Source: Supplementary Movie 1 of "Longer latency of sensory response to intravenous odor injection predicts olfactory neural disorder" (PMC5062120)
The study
The authors examine the intravenous olfactory test, in which an odorant (prosultiamine, garlic/onion smell) is injected into a vein, in patients and in mice. In anaesthetised mice they image the axon terminals of olfactory sensory neurons in the olfactory bulb and measure the timing, size and duration of any response.

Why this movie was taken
It belongs to the basic description of individual glomeruli, apparently in a mouse without a disease model. Adult heterozygous OMP-spH knock-in males carry synaptopHluorin in mature olfactory sensory neurons (green, brighter when their axon terminals release transmitter). The dorsal surface of one olfactory bulb is exposed and filmed by confocal microscopy. Prosultiamine (0.5 mg) is given through the tail vein over 10 s; when this falls on the movie's clock is not stated. Single panel: up is caudal, right is lateral. Arrowheads mark individual glomeruli chosen by the authors. The printed acquisition time runs from 0 to 395 s, roughly 1 s per movie frame (the methods give acquisition at two frames per s). No scale bar.

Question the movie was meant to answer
Does the fluorescence of individual glomeruli change after intravenous odorant, and if so, when and for how long in each?

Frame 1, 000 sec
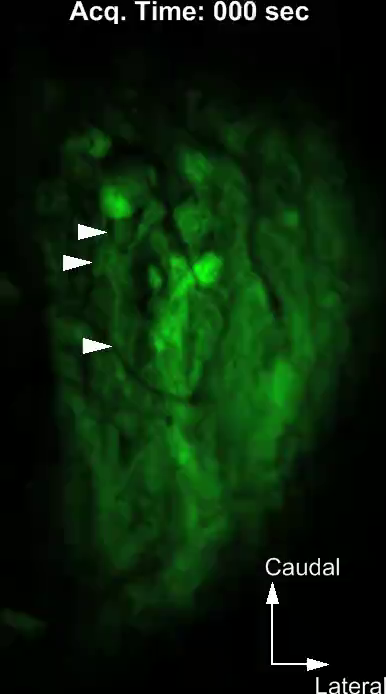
Olfactory sensory neurons in the nose send axons over the olfactory bulb, where axons from neurons expressing the same odorant receptor converge into glomeruli and release glutamate onto mitral, tufted and periglomerular cells. SynaptopHluorin sits on the synaptic vesicles of these axons: it is quenched in the acidic vesicle lumen and brightens when fusion exposes it to neutral extracellular fluid. Its signal therefore reports presynaptic release, and fades as vesicle membrane is retrieved and reacidified.

The experiment asks whether prosultiamine, or an odorous product of it, carried in blood can drive this pathway. It could reach the receptors by diffusing from nasal vessels or by entering lung air and being exhaled; this view of the bulb cannot separate the two.

The frame gives a starting level, presumably before any response. Axon bundles form streaks running roughly rostrocaudally, several compact glomeruli are bright caudally and centrally, and thin dark curves are probably blood vessels that absorb light. This uneven brightness need not mean activity, because resting fluorescence also depends on axon density, reporter already on the surface membrane, and focal depth. The three marked medial glomeruli barely stand out from their surroundings, so any released signal there should be read as a change from this dim baseline.

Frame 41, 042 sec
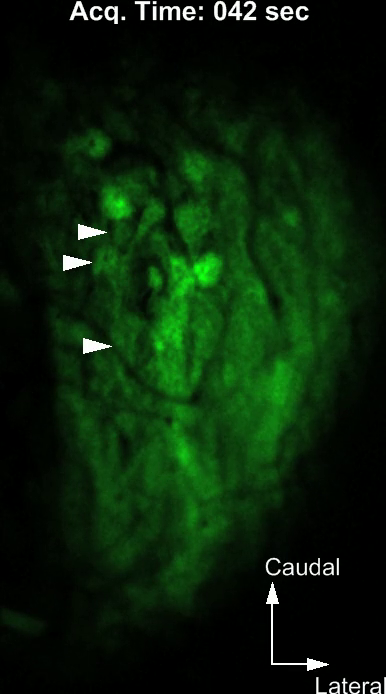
The sensory axon terminals have begun to release more transmitter before this interval ends. The middle marked glomerulus leaves its resting level at about 22-25 s and is roughly 30% brighter by 42 s; the lower one starts at about 29 s and gains roughly 37%, so that its rounded body, darker than its surroundings at first, now stands out from them. The upper one has gained only about 6%. Several unmarked glomerulus-like areas, including two just lateral to the upper one and a small one lateral to the bright central strip, rise at the same time.

Texture sharpens over the whole bulb between about 20 and 30 s through image encoding, which blurs the exact onset and could hide a slightly earlier start. It does not explain the rise: the bright caudal and central glomeruli and the lateral axon sheet lose about 2-3% meanwhile, and nothing shifts position. Net vesicle fusion in selected axon types is therefore the better reading, as expected if odorant has reached some receptor types. The brightest glomeruli keep a standing signal, probably from dense axons and reporter already on the surface membrane.

Because the injection time is not given, the quiet first 20 s or so cannot be turned into a latency; it only supplies a baseline.

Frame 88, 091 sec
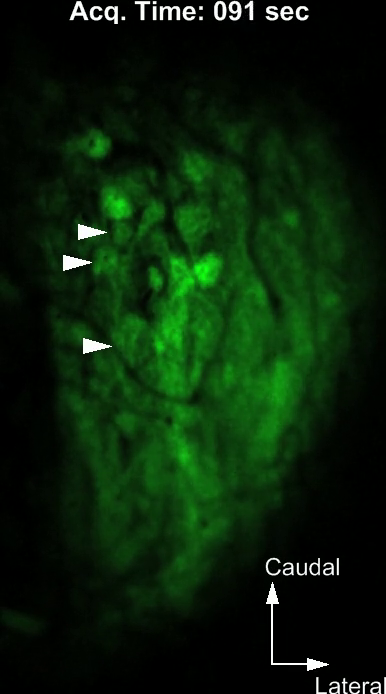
Sensory axon terminals in all three marked glomeruli release more transmitter, at clearly different speeds. The lower one climbs from about 37% above its starting level to 80%, levelling off after about 75 s. The middle one peaks near 40% at about 75 s and has just begun to slip. The upper one, barely changed at 42 s, gains steadily to about 35% and is still rising. A caudomedial ring-shaped glomerulus without an arrowhead follows the same slow course to about 40%.

The brightest glomeruli and the lateral axon sheet lose about 3-4% over the same period, and vessels keep their position. General brightening or a focus shift should have affected them too, so net vesicle fusion in selected axon populations is the likely cause. Each glomerulus pools axons of one receptor type, so such a pattern fits an odorant that activates some types and not others.

The onsets are close but the rises are not: half of the eventual gain is reached at about 34 s in the middle, 43 s in the lower and 71 s in the upper glomerulus. Receptors with different affinities meeting a slowly rising odorant level could produce this, with more sensitive neurons reaching their maximum earlier; differences in delivery within the nose or in adaptation are alternatives.

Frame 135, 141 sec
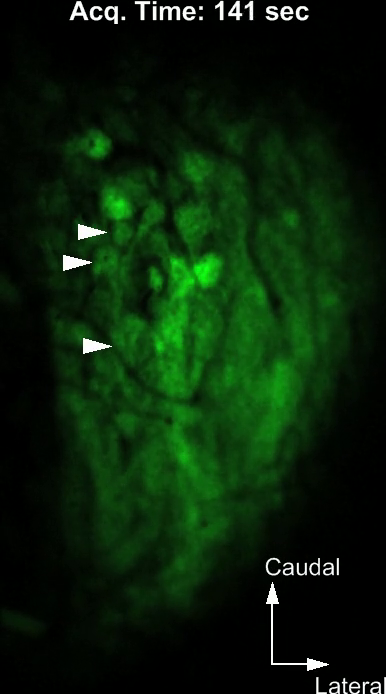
The sensory axons now divide into those still increasing release and those past their maximum. The upper marked glomerulus continues upward, from about 35% to 46% above its start, and the caudomedial ring-shaped glomerulus from about 40% to 51%. The lower one stays close to its plateau, slipping from about 80% to 75%, a loss small enough for tissue fading to explain much of it. The middle one falls from about 38% to 30%, more than the 1-2% lost by nearby lateral tissue, so retrieval there has probably begun to exceed fusion.

Opposite trends in glomeruli lying side by side argue against focus or bleaching as the common cause. They fit axon types that saturate or adapt at different rates while odorant still reaches the receptors.

The reporter integrates release, so a prolonged stimulus lets a slow signal build up. In other work with this reporter, odorant brought to the nose from behind also gave slower rises and slower recoveries than the same odorant drawn in through the nostrils [PMC3626767]. The slow course here would suit an internal odorant supply, but this view of the bulb cannot show the route.

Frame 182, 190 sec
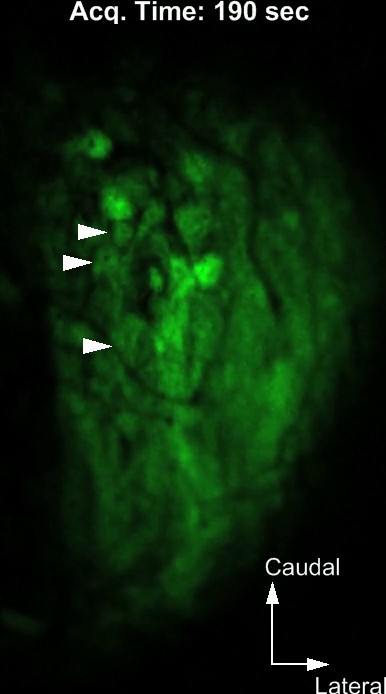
Vesicle retrieval now outpaces fusion in the lower marked glomerulus, while the slowest axons reach their maximum. The lower one falls from about 75% to 63% above its starting level and loses contrast against its immediate surroundings. The middle one falls from about 30% to 22%. The upper one creeps from about 46% to a peak near 49% at about 190 s, and the caudomedial ring-shaped glomerulus peaks near 55% at about the same time.

Lateral tissue fades by only about 2% and the brightest central glomeruli hold, so bleaching accounts for a small part of the lower glomerulus's loss. The lateral axon streak fades rather more, about 4%, perhaps from uneven bleaching or a slight focal change.

The upper glomerulus therefore peaks about 100 s after the lower and nearly two minutes after the middle. Because some axons still hold their maximum, odorant has probably not left the nose, and the earlier decline of others looks more like receptor adaptation than a simple end of the stimulus. Slow removal of reporter from the terminal membrane could also shape these differences.

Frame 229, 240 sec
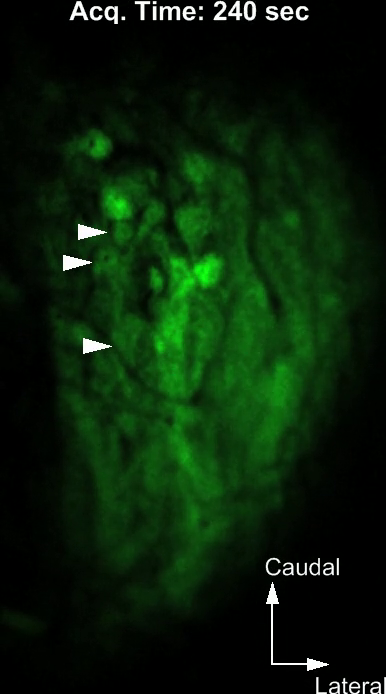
The sensory axon response is declining in all three marked glomeruli, with retrieval ahead of fusion. The lower one falls from about 63% to 50% above its starting level, the middle one from about 22% to 17%, and the upper one, now past its peak, from about 49% to 44%. The caudomedial ring-shaped glomerulus falls from about 55% to 46%.

The lateral axon sheet loses only about 1% and nearby lateral tissue 1-2%, so the losses in the lower, upper and caudomedial glomeruli exceed that general fading. The lateral axon streak fades by about 4%; since axon bundles in the nerve layer contain few release sites, that part is more likely bleaching or slight focal drift than vesicle retrieval. The brightest central glomeruli hold. The middle glomerulus's loss is small enough that fading may contribute much of it.

This is the first interval in which both quickly and slowly recruited axons decline together. Odorant clearance would produce that, added to receptor adaptation already suggested in the faster ones. Fluorescence lags behind release, because reporter already on the membrane must still be retrieved and reacidified, so the actual fall in fusion may have begun earlier.

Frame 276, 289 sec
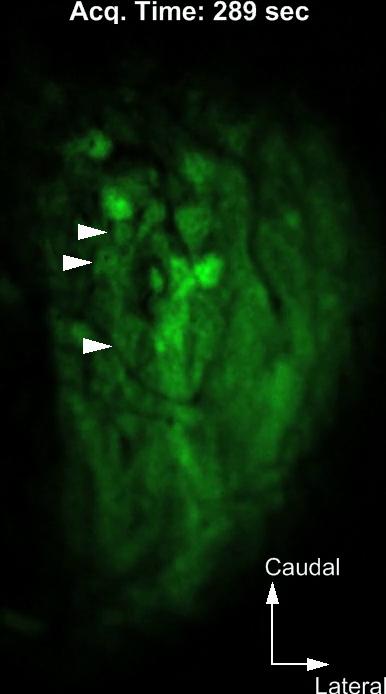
Retrieval continues to outpace fusion in the lower and upper marked glomeruli. The lower one falls from about 50% to 33% above its starting level, passing half of its peak gain at about 270 s, and its rounded body largely blends into its surroundings. The upper one falls from about 44% to 35% and the caudomedial ring-shaped glomerulus from about 46% to 33%. The middle one has stopped falling and stays near 17%.

Lateral tissue fades by only 1-2% and the brightest central glomeruli hold, so most of the losses are local and fit less transmitter release. Falling odorant supply and receptor adaptation both remain possible.

An unmarked small patch just medial to the lower glomerulus does the opposite: from about 250 s it brightens from roughly 19% to 29% above its start. It may be a glomerulus with renewed local release, but a small change in focus or tissue position at that spot cannot be excluded. It is too isolated to mean a second odour response across the bulb.

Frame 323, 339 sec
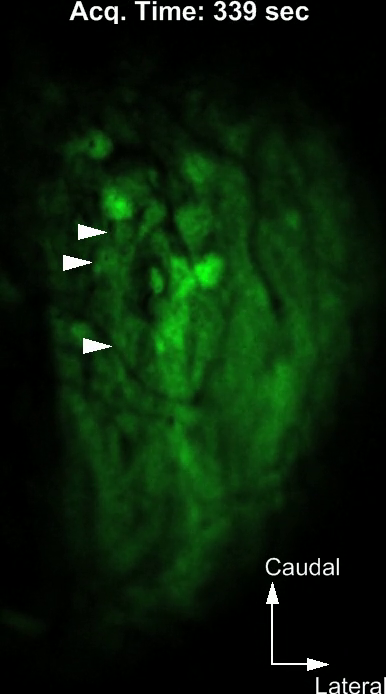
The slow axons continue to return toward rest, while the lower glomerulus settles above its starting level. The upper marked glomerulus falls from about 35% to 21% over its start, passing half of its peak gain at about 330 s, and the caudomedial ring-shaped one from about 33% to 20%. The lower one loses only a few per cent and flattens near 29% from about 310 s. Lateral tissue fades by 1-2%, too little to explain the upper glomerulus's loss.

The middle one rises slightly, from about 17% to 21%. An unmarked spot between it and the upper one brightens gradually at the same time, so part of this gain may come from that neighbour. The patch medial to the lower glomerulus peaks at about 33% and starts to dim by 339 s, and the small bright glomerulus-like body beside the central dark vessel also gains. These scattered changes could be spontaneous release or slight local movement; they do not resemble the earlier, widespread recruitment.

The main fall fits odorant clearance or receptor adaptation, with retrieval slowly removing surface reporter. The residual signal in the lower glomerulus may be slow retrieval or weak continuing release; its end cannot be timed from fluorescence alone.

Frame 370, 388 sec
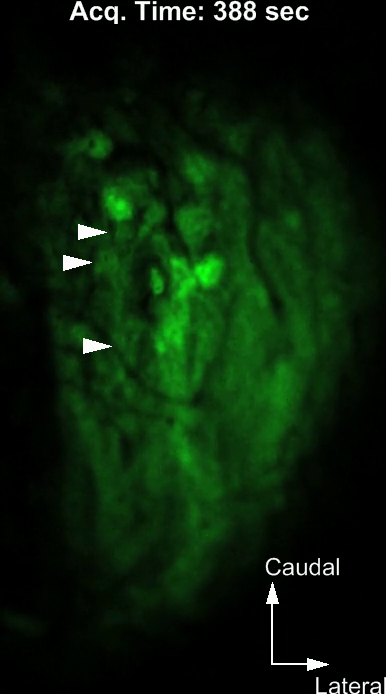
The sensory axon response is nearly over, but the marked glomeruli have not returned fully to their starting levels. The lower one eases from about 29% to 25% above its start and the upper one from about 21% to 17%; the caudomedial ring-shaped glomerulus falls from about 20% to 12%. Lateral tissue has faded by about 12% since the beginning, so general fading would make these residual gains look smaller than they are. Low continuing release, or reporter not yet retrieved, could maintain them.

The middle glomerulus holds near 21% until about 375 s and then drops to about 14% within some 10 s. An unmarked spot between it and the upper glomerulus brightens to a maximum at about 373 s and fades steeply over the same seconds, so the middle one's drop partly reflects that local event. The patch medial to the lower glomerulus also lost its late gain by about 362 s. Vessels and bright glomeruli keep their form, which rules out a large focus shift, but a small local movement or a brief burst of release would look alike.

These events are confined to single spots, so there is no second recruitment across the bulb. A second stimulus would be needed to tell odorant clearance from receptor adaptation.

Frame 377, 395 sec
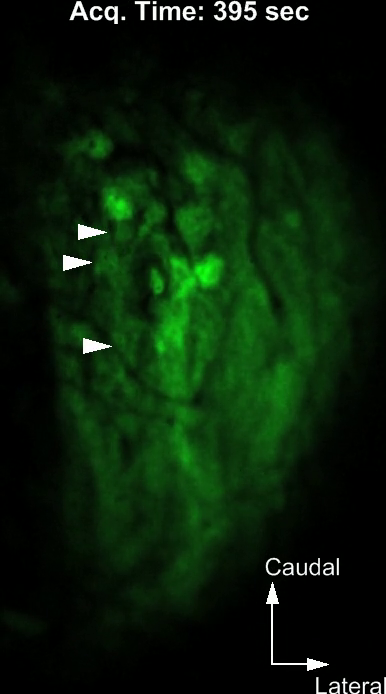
The sensory axon terminals change little over these last 7 s. The three marked glomeruli stay within about 1% of their levels at 388 s, roughly 25% above the starting level in the lower, 16% in the upper and 14% in the middle one. The spot between the upper and middle glomeruli finishes fading to its starting level. Axon bundles, vessel edges and the brightest glomeruli hold, and there is no late recruitment of other axons.

The bulb therefore ends nearly steady but not fully reset. The residual signal could be slow retrieval of reporter, weak release driven by remaining odorant, or a small change in resting level; seven seconds are too short to tell a steady balance from a slow decline. Quiet terminals would not prove that all odorant has gone, since adapted receptors would leave them equally quiet.

The long course seen in several glomeruli would suit a blood-borne stimulus that builds up and clears gradually, but the route to the receptors cannot be seen from the bulb and the injection time is not given.

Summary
Olfactory sensory neurons that share a receptor converge on the same glomeruli, where their terminals release glutamate. SynaptopHluorin brightens when vesicles fuse and dims as membrane is retrieved and reacidified. After a quiet first 20 s or so, terminals in all three marked glomeruli and in at least seven unmarked glomerulus-like areas brightened. The onsets fell close together, at about 22-30 s on the movie's clock, but the rises differed. The middle marked glomerulus peaked near 40% above its start at about 75 s, the lower near 80% at about 90 s, and the upper near 49% at about 190 s. By 240 s all three were declining; the lower lost half of its gain by about 270 s and the upper by about 330 s, and none had returned fully to its start at 395 s. The brightest glomeruli stayed within about 5% of their starting level, and the lateral axon sheet slowly dimmed. The likely picture is selective recruitment of axon types by a slowly supplied odorant, followed by clearance, adaptation, or both.

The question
Yes: the fluorescence of each marked glomerulus rises and falls locally, while unresponsive neighbours do not rise. The rises begin almost together, within the limits set by image encoding around 20-30 s; the upper one's onset is the least certain. Half of the gain is reached at about 34 s in the middle, 43 s in the lower and 71 s in the upper glomerulus. The signal stays above half of its peak gain for about 160 s in the middle, 225 s in the lower and 260 s in the upper one. These values come from displayed brightness without bleaching correction, so decays look somewhat faster and residual signals smaller than they are. Latency cannot be given without the injection time, and no vehicle injection is shown, so dependence on the odorant is inferred. In the paper's companion movie, glomeruli on a side labelled occluded and on the open side brighten at similar times, mostly reaching half of their gain at about 40-60 s. This argues against odour entering only through the open nostril, but does not separate blood supply to the nose from exhaled air.

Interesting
First, onsets are close but peaks are spread over about two minutes, and a caudomedial ring-shaped glomerulus without an arrowhead follows the slow course of the upper one, gaining about 55%. Receptors of different affinity may follow a slowly rising odorant level at different points of their range, or neurons may adapt at different rates. The spread is clear and its cause a guess; graded doses, repeated injections and breath sampling for odorant would test it.

Second, late in the movie small unmarked spots brighten alone: one just medial to the lower glomerulus from about 250 to 340 s, and one between the upper and middle glomeruli up to about 373 s, each then fading within tens of seconds. Spontaneous release in single glomeruli is possible, but so is slight movement in depth. My confidence is low; volume imaging with a second, activity-independent label would separate these.

Third, the brightest glomeruli kept their brightness without a visible response. They may lack receptors for this odorant, or their dense axons and surface reporter may mask a small rise. The standing brightness is clear but its cause is not; other odorants and acid quenching of surface reporter could tell.

